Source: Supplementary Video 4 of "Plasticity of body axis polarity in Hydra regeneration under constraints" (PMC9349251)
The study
The authors cut tissue rings from the bodies of two Hydra, fuse them in chosen orientations and positions, and film regeneration to test what sets the polarity of the body axis.

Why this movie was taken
It is an example of the "anti-oriented head-to-foot" arrangement. Both rings point the same way, but the ring from the upper half of one animal sits below the ring from the lower half of another, so the upper ring's head-facing side adheres to the lower ring's foot-facing side. Hydra vulgaris (AEP), lifeact-GFP strain. The rings were held on a wire for about 6-8 h to fuse, then freed. Left in the frames: bright field. Right: epifluorescence, with each parent's tissue marked by an electroporated dye: green, Alexa Fluor 647 dextran; magenta, Texas Red dextran (green here is not the GFP). Which colour is the upper ring is not stated. The clock shows hours:minutes after excision, 09:00 to 29:30, about 15 min per frame. Scale bar 200 µm.

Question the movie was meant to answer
How does the fused tissue change shape over time, and where do body structures form relative to the two labelled rings?

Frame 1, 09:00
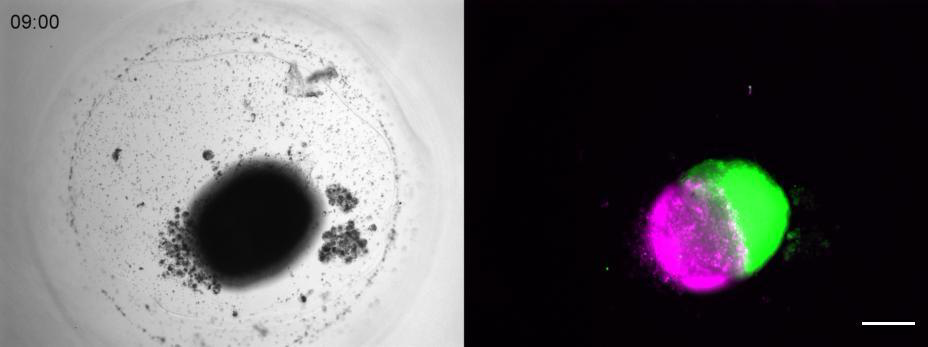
Hydra's body wall is two epithelial sheets, ectoderm and endoderm, on a shared extracellular matrix, with contractile actin fibres running mainly along the body axis in the ectoderm and around it in the endoderm. From other work, an excised piece keeps its original polarity, and a Wnt-based organizer usually forms at its head-facing end. Tissue from nearer the original head also has greater head-forming potential.

This graft sets those cues against each other. Both rings point the same way, so polarity favours a head at the lower ring's free end. The highest original position, however, lies on the upper ring's face, now buried at the junction.

At 9 h the rings are joined into a compact, opaque ovoid about half a millimetre across, with no tentacles, mouth cone or foot visible. The Texas Red and Alexa Fluor 647 tissues occupy opposite halves and meet along a fairly sharp border, so the parental cells have not mixed widely. The narrow band of overlapping signal could be interlocked cells or tissue overlying tissue in projection. The open ends have probably sealed; the clumps of rounded cells beside both halves are probably shed from damaged tissue. The frame does not yet reveal which end will become the head.

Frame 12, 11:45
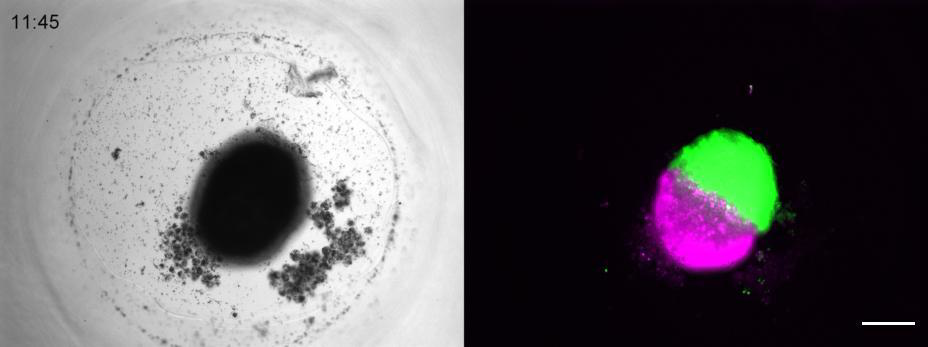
The fused rings now behave as one contractile tube, stretching and then shortening along an axis that crosses the junction. Between 10:00 and 10:30 the ovoid becomes a cylinder roughly 800 µm long with one parent's tissue at each end; it is shorter by 10:45 and compact again by 11:15. Such fast, reversible change points to muscle rather than growth: probably circular endodermal fibres squeeze the tube longer, then longitudinal ectodermal fibres shorten it. Both rings lengthen together, suggesting inherited fibre alignment and mechanical continuity across the graft, though actin itself is not shown.

As the body shortens, a clump of cells appears beside the Alexa Fluor 647 end and remains outside. Contraction may have expelled it from the cavity, or dislodged debris already shed.

The tissue also turns, but the dye border stays sharp and straightens, so some of the earlier overlap was probably projection. No head or foot has formed, and stretching along this axis does not reveal which end will be the head.

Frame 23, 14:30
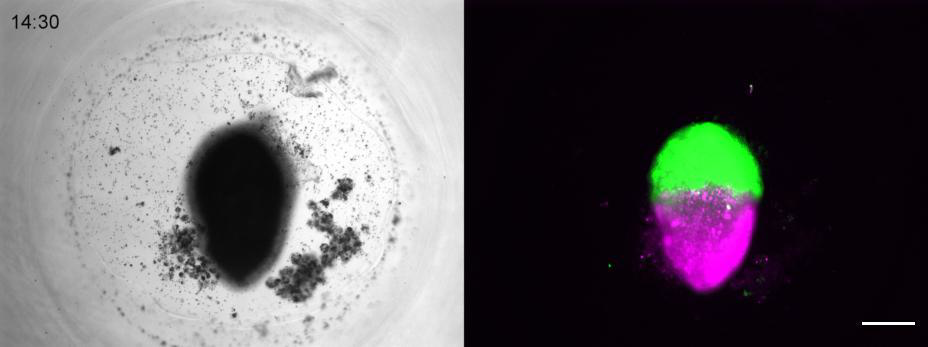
The graft is still cycling between stretched and contracted states, more gently than before: it lengthens from about 540 to 620 µm by 12:45-13:00, is compact again by 13:30, and reaches about 650 µm by 14:30. Both parents' tissues take part each time, which again fits muscle acting across a sound junction.

What differs is that the two ends no longer match. The Texas Red end starts to narrow at 14:00 and is a blunt cone by 14:30, while the Alexa Fluor 647 end stays broad and domed. Circular endodermal fibres may be squeezing that end more strongly, or it may be starting to shape a foot or mouth cone. The Alexa Fluor 647 end made a slight point at 13:30 and then lost it, so a taper alone does not identify the head; persistence would be more telling.

The dye border now lies across the long axis with only a narrow overlap, so the tissues still stay largely in their own territories. No tentacles are visible.

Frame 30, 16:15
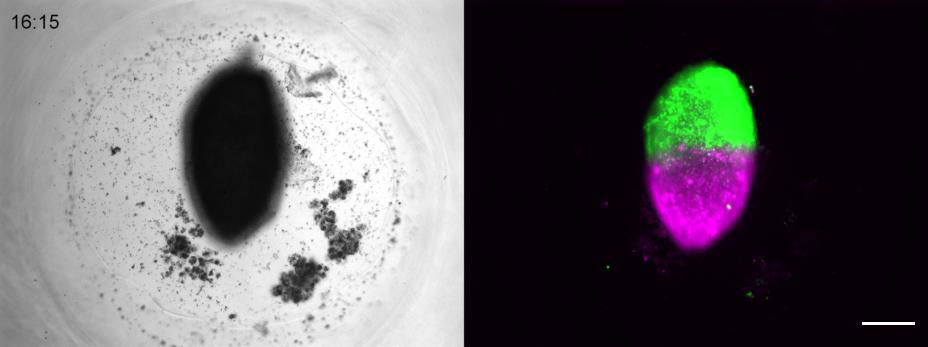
The graft is still contracting as a single muscular body, and this interval brings its strongest rounding so far, twice over. It stretches to about 690 µm by 15:00, balls up to about 550 µm by 15:15, re-extends to about 670 µm by 15:30, collapses again to a near-sphere about 500 µm across by 15:45, and reaches roughly 710 µm by 16:15. A full cycle therefore takes about half an hour, and any faster ones would be missed between frames. It widens as it shortens, as a fluid-filled body of nearly constant volume should, so longitudinal ectodermal fibres probably shortened both rings together. Some tilting may exaggerate the overlapping dye signals in the rounded states.

The Texas Red end's taper softens at 15:00, vanishes at each rounding, and returns at 15:30 and 16:00. This recurrence hints at a lasting regional difference, perhaps in fibre arrangement or wall stiffness, but is not evidence of a head or foot. The Alexa Fluor 647 end also points slightly at 15:15 and 16:00, then rounds again.

The border re-forms after each shape change, so the junction withstands the strain. Unlabelled gaps become clearer in the stretched Alexa Fluor 647 tissue, probably from mosaic dye loading seen as the body turns. No tentacles have appeared.

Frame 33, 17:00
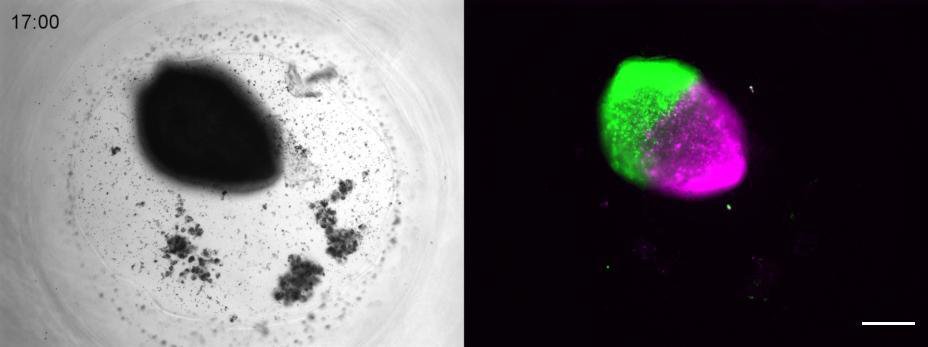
The graft goes through another, milder contraction cycle, shortening from about 710 to 610 µm by 16:30, re-extending to roughly 670 µm by 16:45 and shortening again to about 630 µm by 17:00. It also swings its long axis by about 60°. Hydra ectoderm has no swimming cilia, so uneven muscle contraction against the dish is the likeliest cause, although passive drift cannot be excluded.

The Texas Red end loses its symmetrical cone, becoming blunt by 16:45 and an off-axis corner by 17:00. The Alexa Fluor 647 end also turns angular, with a flattened tip. Because both ends keep changing, the earlier hint of a lasting taper at the Texas Red end is weakened; local contraction or a changing viewing angle explains these shapes better than a mouth cone or foot.

A small tuft without visible dye signal travels with the Alexa Fluor 647 end, probably shed cells still stuck there. The dye border turns with the body and stays intact, so the rings move as one. No tentacles are visible.

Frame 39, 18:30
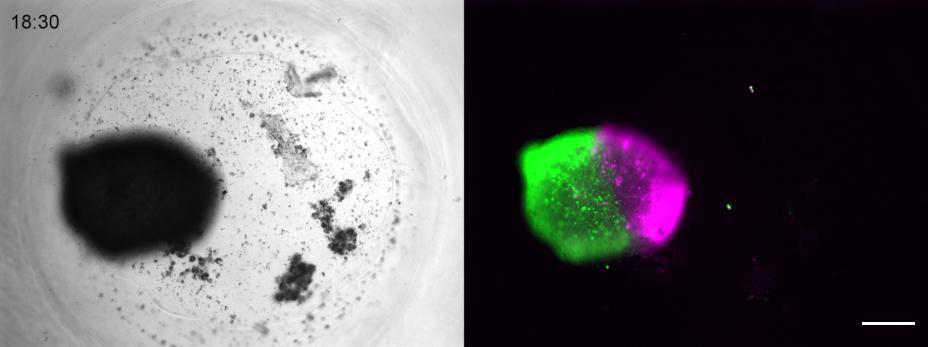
The graft keeps cycling, but its Alexa Fluor 647 end now carries a small projection that outlasts a contraction. The body is rounded at 17:15, with one corner standing out on that end; it stretches to about 770 µm at 17:45 with the Texas Red end tapered, then shortens to a compact ovoid by 18:00. As the Texas Red end rounds off, the same corner of the Alexa Fluor 647 end protrudes; it becomes a distinct nub at 18:15 and remains a blunter corner at 18:30. The dye places it in that ring's tissue. It could be an early tentacle, mouth cone or foot, or locally contracted or imperfectly healed wall; its shape alone cannot decide.

A blurred clump without clear dye signal appears beside this end at 18:15 and is left behind by 18:30, probably the attached tuft coming loose. Meanwhile the body swings and shifts by about 250 µm, consistent with contraction against the dish, though drift remains possible. The dye border stays coherent, and no definite tentacles have formed.

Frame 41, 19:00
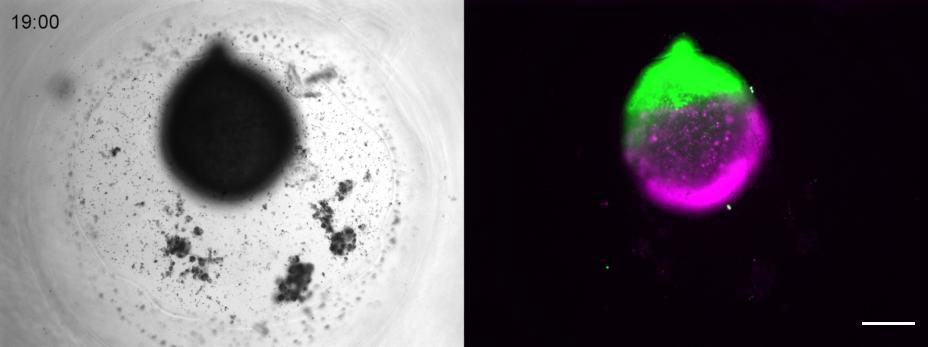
The graft contracts again, and the small projection on the Alexa Fluor 647 ring, briefly masked, returns as a sharper structure. The body barely changes through 18:45, when this end flattens and the projection is reduced to a corner. By 19:00 the body has rounded to roughly 500-550 µm across, while a nipple roughly 80-100 µm wide stands out from the brightest Alexa Fluor 647 tissue, where the earlier corner also lay.

That recurrence suggests a local difference in wall stiffness or fibre arrangement, revealed when the rest of the body rounds. It now lies at that ring's pole in this view, but a tube seen from one side can bring an off-axis bump to its outline, so a tentacle bud, a mouth cone, local contraction and imperfect healing all remain possible. The Texas Red end is smoothly domed.

Between 18:45 and 19:00 the graft also turns by about 90° and shifts roughly 400 µm. Its own contractions are a likely cause; the shed clumps that stay put are settled on the dish, so they do not exclude a gentle current. The dye border survives, and no definite tentacles are visible.

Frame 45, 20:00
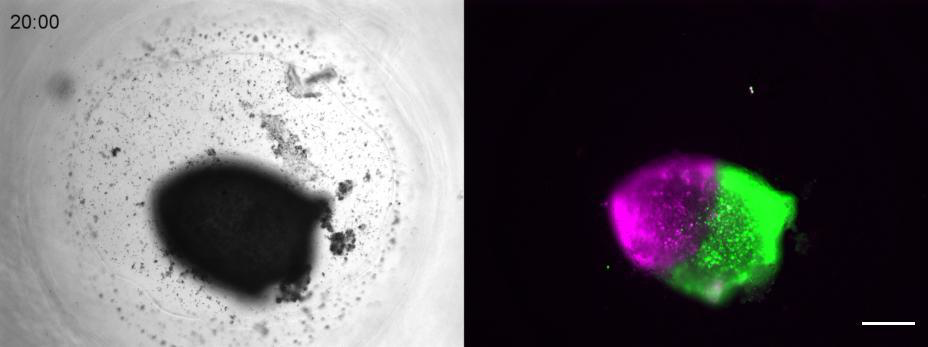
The graft runs another full contraction cycle, and the Alexa Fluor 647 projection survives it in altered form, strengthening the case for a lasting local difference in that wall. The body stretches to about 820 µm by 19:30, with both ends tapering and the projection merging into the narrowed tip. It then shortens to about 630 µm by 19:45, probably through longitudinal ectodermal fibres, and a blunt knob reappears in the same bright tissue, persisting at 20:00.

By 20:00 the knob lies off-centre, and a second corner marks this ring's flank near the dye border, with an indented wall between them. This weakens the simple polar-cone reading: the corners could be early tentacle or foot tissue, or uneven contraction. Shed clumps touch both and blur their bright-field outlines.

The shortening also accompanies a sharp turn and then a shift across the dish. The dye border stays coherent, and no definite tentacles are visible.

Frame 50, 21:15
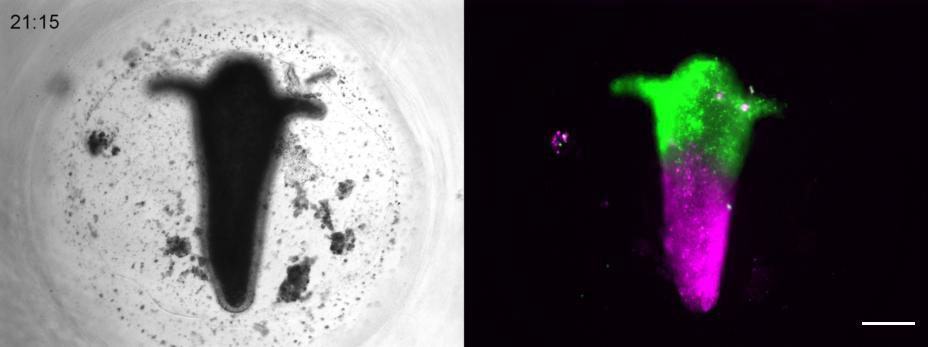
The graft has made a head on the Alexa Fluor 647 ring. By 20:15 that ring bears two slender tentacles on opposite flanks, and they persist through every later shape change. Growth to 150-200 µm in 15 minutes is implausible, so muscle probably extended buds already formed. The dye supports this: one tentacle lies in the brightest Alexa Fluor 647 tissue, like the recurring knob, and the other carries a small patch with both dyes at its base, as the second corner did at 20:00.

The head also seems to have a working opening. At 20:15-20:45 a dense mass sits inside the rounded dome between the tentacles. When the body contracts at 21:00, a clump about 85 µm across, bright in both dyes, lies on previously empty dish where the dome's tip had been. The polyp probably expelled cell debris from its gut through a forming mouth, though the passage itself is not seen.

The authors' legend for this movie says polarity reversed, with the head on an originally foot-facing edge. In this arrangement the only free foot-facing edge belongs to the upper ring, so Alexa Fluor 647 must mark that ring. Reversal under grafting is known in Hydra (PMC8872179); greater head-forming potential in upper tissue could explain it, but no organizer is imaged.

The body stretches to nearly 1 mm by 21:15. The Texas Red end tapers opposite the head, as a foot end would.

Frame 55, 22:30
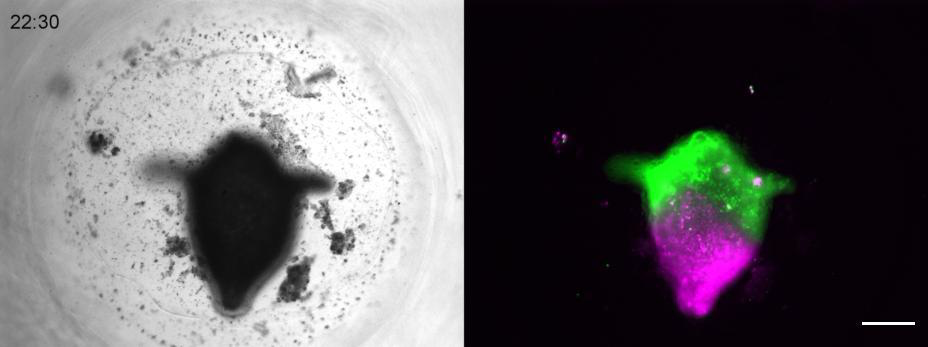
The graft now works as a small polyp with a settled axis: the head stays on the Alexa Fluor 647 ring, and no second set of tentacles appears at the junction or in the Texas Red tissue. The body shortens from nearly 1 mm to about 750 µm by 21:30, re-extends to 850 µm, then slowly shortens to 700 µm by 22:30. Both tentacles stay extended through this, suggesting that their muscle is controlled partly separately from the trunk's.

In the first contraction both ends move inward, but after 22:00 the head retracts about 170 µm while the Texas Red tip barely moves. An adhesive basal disc may be anchoring that tip, although friction could do the same. The tip rounds at 21:45, then narrows again, ending in a small knob.

By 22:30 the apex between the tentacles is more pointed, like a mouth cone, and a small round bump outlined by Alexa Fluor 647 stands beside it on the side of the brighter tentacle. It could be another tentacle bud or a fold of the retracting wall. The undyed film near the head has lain on the dish since about 18:00 and is merely uncovered as the head withdraws, so it is not something the mouth released now.

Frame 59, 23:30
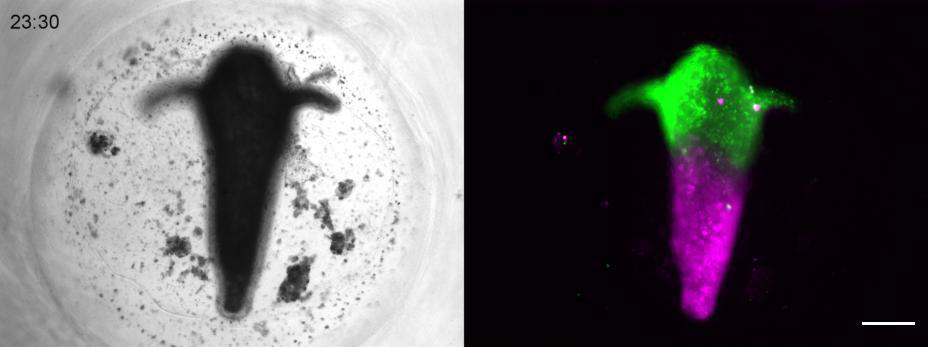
The young polyp twice swaps between a contracted and a longer form, ending in its longest stretch yet, and its Texas Red tip looks anchored. The body lengthens to about 770 µm at 22:45, is about 690 µm at 23:00 and 620 µm at 23:15, then reaches just over 1 mm by 23:30. The rounded foot end bulges some 80-90 µm outward in the strongest contraction, yet once narrow again its tip lies within about 15 µm of its place at 23:00, while the head has advanced about 400 µm. Returning to one spot strengthens the case for an adhesive basal disc, though friction is not excluded.

The Texas Red tissue lengthens most, from about 310 to 620 µm, becoming a slim column, while the head ring gains only about a third. Circular endodermal fibres probably squeeze this column hardest, as expected of trunk and foot-end tissue.

Both tentacles look shorter or blurred at 22:45 and 23:15, when the head is also out of focus, so it was probably tilted or lifted off the dish; at 23:30 they extend and curve. The small round bump beside the mouth cone shows again at 23:00, in the same brightly dyed tissue as before, which favours a tentacle bud over a passing fold. The dye border holds, and no second head appears.

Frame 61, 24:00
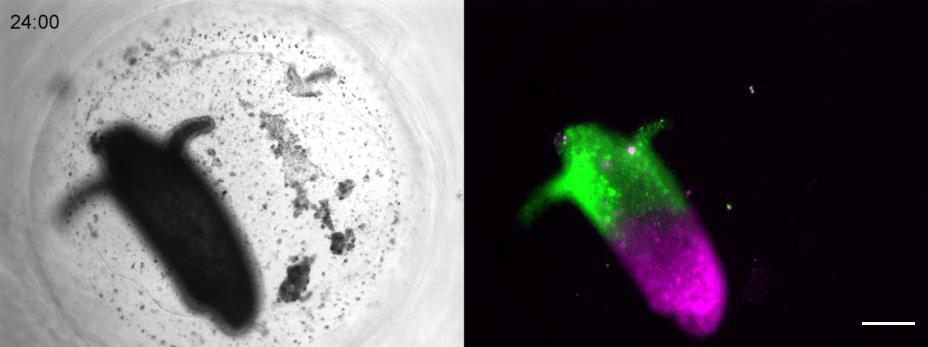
The young polyp swings its head sideways around a nearly fixed foot end, bending or leaning as an attached Hydra does. Through 23:45 the body only shortens slightly, from just over 1 mm to about 950 µm, with its Texas Red tip in place. By 24:00 its axis has turned about 25-30° and the head has swept roughly 450 µm, while the tip has shifted only about 60 µm. Stronger longitudinal contraction on one side could cause this. Pivoting favours basal attachment, but the small slip means firm adhesion is still unproven.

The Texas Red column shortens by about a fifth and thickens, leaving a small knob at its tip, perhaps a forming basal disc. The head ring changes length little, so circular muscle has probably relaxed mainly in the trunk.

Both tentacles stay extended as the body shortens. The clump at the mouth-cone end has not moved; the head reached it, so this is not evidence of feeding. The dye border remains coherent.

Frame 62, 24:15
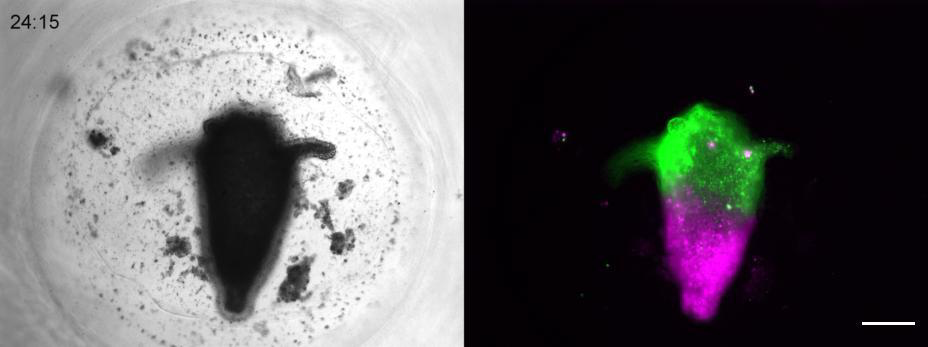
The young polyp swings its head sideways again around an anchored foot end, while the trunk tapers toward the foot. The body axis turns about 40° and the head sweeps roughly 500 µm, yet the Texas Red tip moves back only about 60 µm, to within about 10 µm of where it lay at 23:45. The displacement seen at 24:00 was therefore probably the foot end bulging or tilting over its attachment, not a lasting slip. This second pivot strengthens the case for basal attachment, probably with longitudinal ectodermal fibres shortening more on one side. The clump beside the mouth cone is left in place, so it was neither eaten nor firmly attached to the head.

The body shortens modestly, from about 900 to 790 µm, and the Texas Red column narrows to a slim, knobbed end below a broad head. Circular endodermal fibres are probably squeezing the foot end, giving it a stalk-like form, though basal disc cells are not identified.

Both tentacles remain extended. The small rounded bump in Alexa Fluor 647 tissue beside the mouth cone is now its clearest yet. It has returned at the same place since 22:30, at several body lengths, so it is probably a third tentacle bud. The dye border stays coherent, though slanted.

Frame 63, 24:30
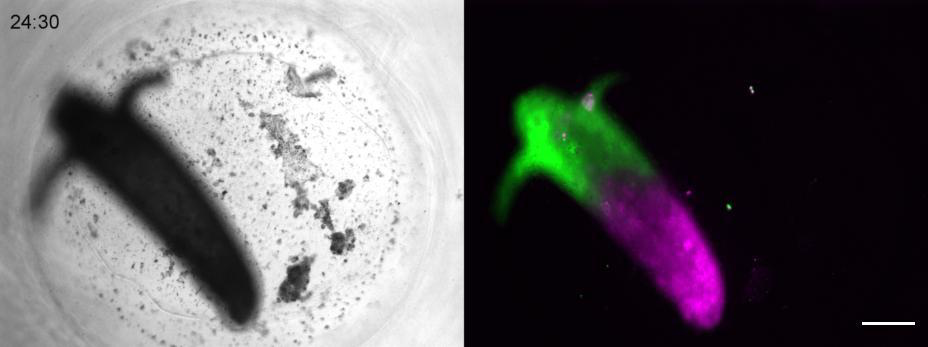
The young polyp makes its longest reach yet, stretching and swinging its head across the dish around a foot end that barely moves. The body grows from about 820 µm to 1.1 mm and its axis turns roughly 40°, so the head sweeps nearly 700 µm while the Texas Red tip shifts only about 30 µm. This third and largest pivot, with the least slip, further supports basal attachment. Slight bowing of the trunk suggests unequal longitudinal contraction around its circumference.

Both rings lengthen, by roughly a third or more, and the broad wedge becomes a slim, nearly even column. Circular endodermal fibres are therefore probably squeezing along the whole tube, including the head ring, which changed little in earlier stretches. The Texas Red tip is now rounded, so the stalk-like knob was at least partly a contraction shape.

Both tentacles persist. The possible new bud is not distinguishable, perhaps because the head has turned or lifted from focus, so it remains unconfirmed. The dye border holds.

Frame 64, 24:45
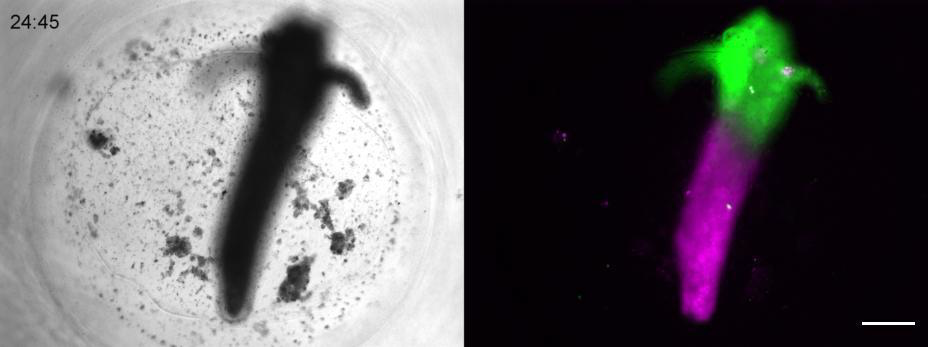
The young polyp makes a still wider sweep around its foot end, consistent with an attached Hydra steering its head by muscle. Its axis turns nearly 60° and the head travels about 0.95 mm across the dish, while the Texas Red tip shifts only about 40 µm, back toward its place at 24:15, and the shed clumps stay put. This fourth pivot again favours basal attachment. Longitudinal ectodermal fibres probably shortened more on the side toward which it swung, although the movement between frames is unseen.

The body also lengthens slightly, to nearly 1.2 mm, mostly in the Texas Red column, which slims while the head ring stays broad. Circular endodermal squeezing therefore again appears strongest in the trunk.

Both tentacles now curve back toward the foot. The leading one has changed its bend and the other is out of focus, probably lifted off the dish, suggesting movement independent of each other. The mouth-cone end looks pointed in Alexa Fluor 647, and a blurred bump beside it, on the side of the out-of-focus tentacle, marks where the probable third bud lay at 24:15. No open mouth is visible. The dye border remains coherent.

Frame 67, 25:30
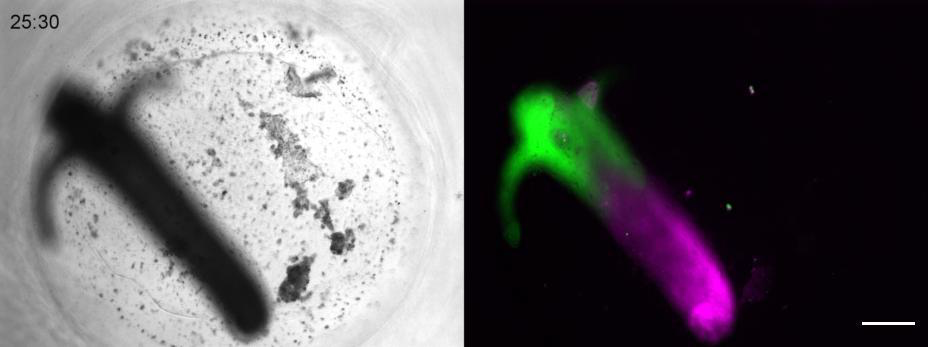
The young polyp contracts and re-extends toward one side, then swings to the other, searching with its head from its foot. It shortens from nearly 1.2 mm to 0.9 mm by 25:00, probably through longitudinal ectodermal fibres, then reaches 1.1 mm by 25:15 as circular endodermal fibres squeeze the trunk. Through this the Texas Red tip stays within about 60 µm. By 25:30 the axis has turned about 65° and the head has travelled over 1 mm, while the outline of the foot end reaches roughly 110 µm farther out, away from the head. That tip is out of focus and a bright spot of Texas Red tissue shows just inside it, so the foot could have slipped, or its end could have tilted and bulged past a point that is still attached. From other work, Hydra's basal disc sticks with a secreted glue but can also let go (PMC5080974).

At 25:00 the small, rounded bump in Alexa Fluor 647 tissue beside the mouth cone is visible again at its usual place, so it fits a third tentacle bud; it is blurred afterwards. The patch carrying both dyes still rides at the other tentacle's base, where it has been since 20:15: clinging debris, engulfed dyed material and a few mixed cells are all possible. Both tentacles persist, and the main dye border remains coherent.

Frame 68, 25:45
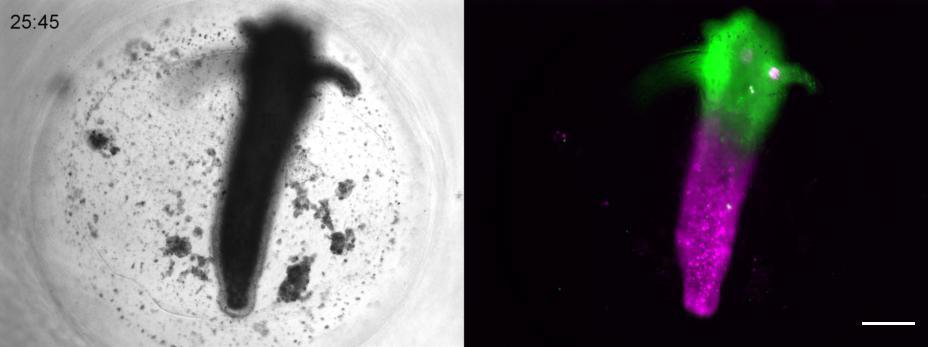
The young polyp swings its head back across the dish at nearly constant length, so muscle is steering the body rather than lengthening it. Its axis turns about 55° and the head travels about 0.9 mm while the body stays near 1.1 mm. Longitudinal ectodermal fibres probably shorten more on one flank. The Texas Red tip draws back about 110 µm and comes to rest within about 10 µm of its place at 25:15. A foot that had slipped and re-stuck would be unlikely to return so exactly, so the outline at 25:30 was probably the foot end tilting and bulging over a held basal disc.

The foot end narrows to a blunt knob, probably through circular endodermal squeezing. Sharper focus now shows a translucent rim around a dark core, fitting ectoderm over endoderm, and the Texas Red signal as bright puncta, probably dye held in vesicles or unevenly loaded cells.

Both tentacles persist, one blurred and probably lifted, the other short and curved. The probable third bud stands out beside the mouth-cone dome; a weaker bump on the other side could be a further bud or a wall fold. The dye border stays coherent.

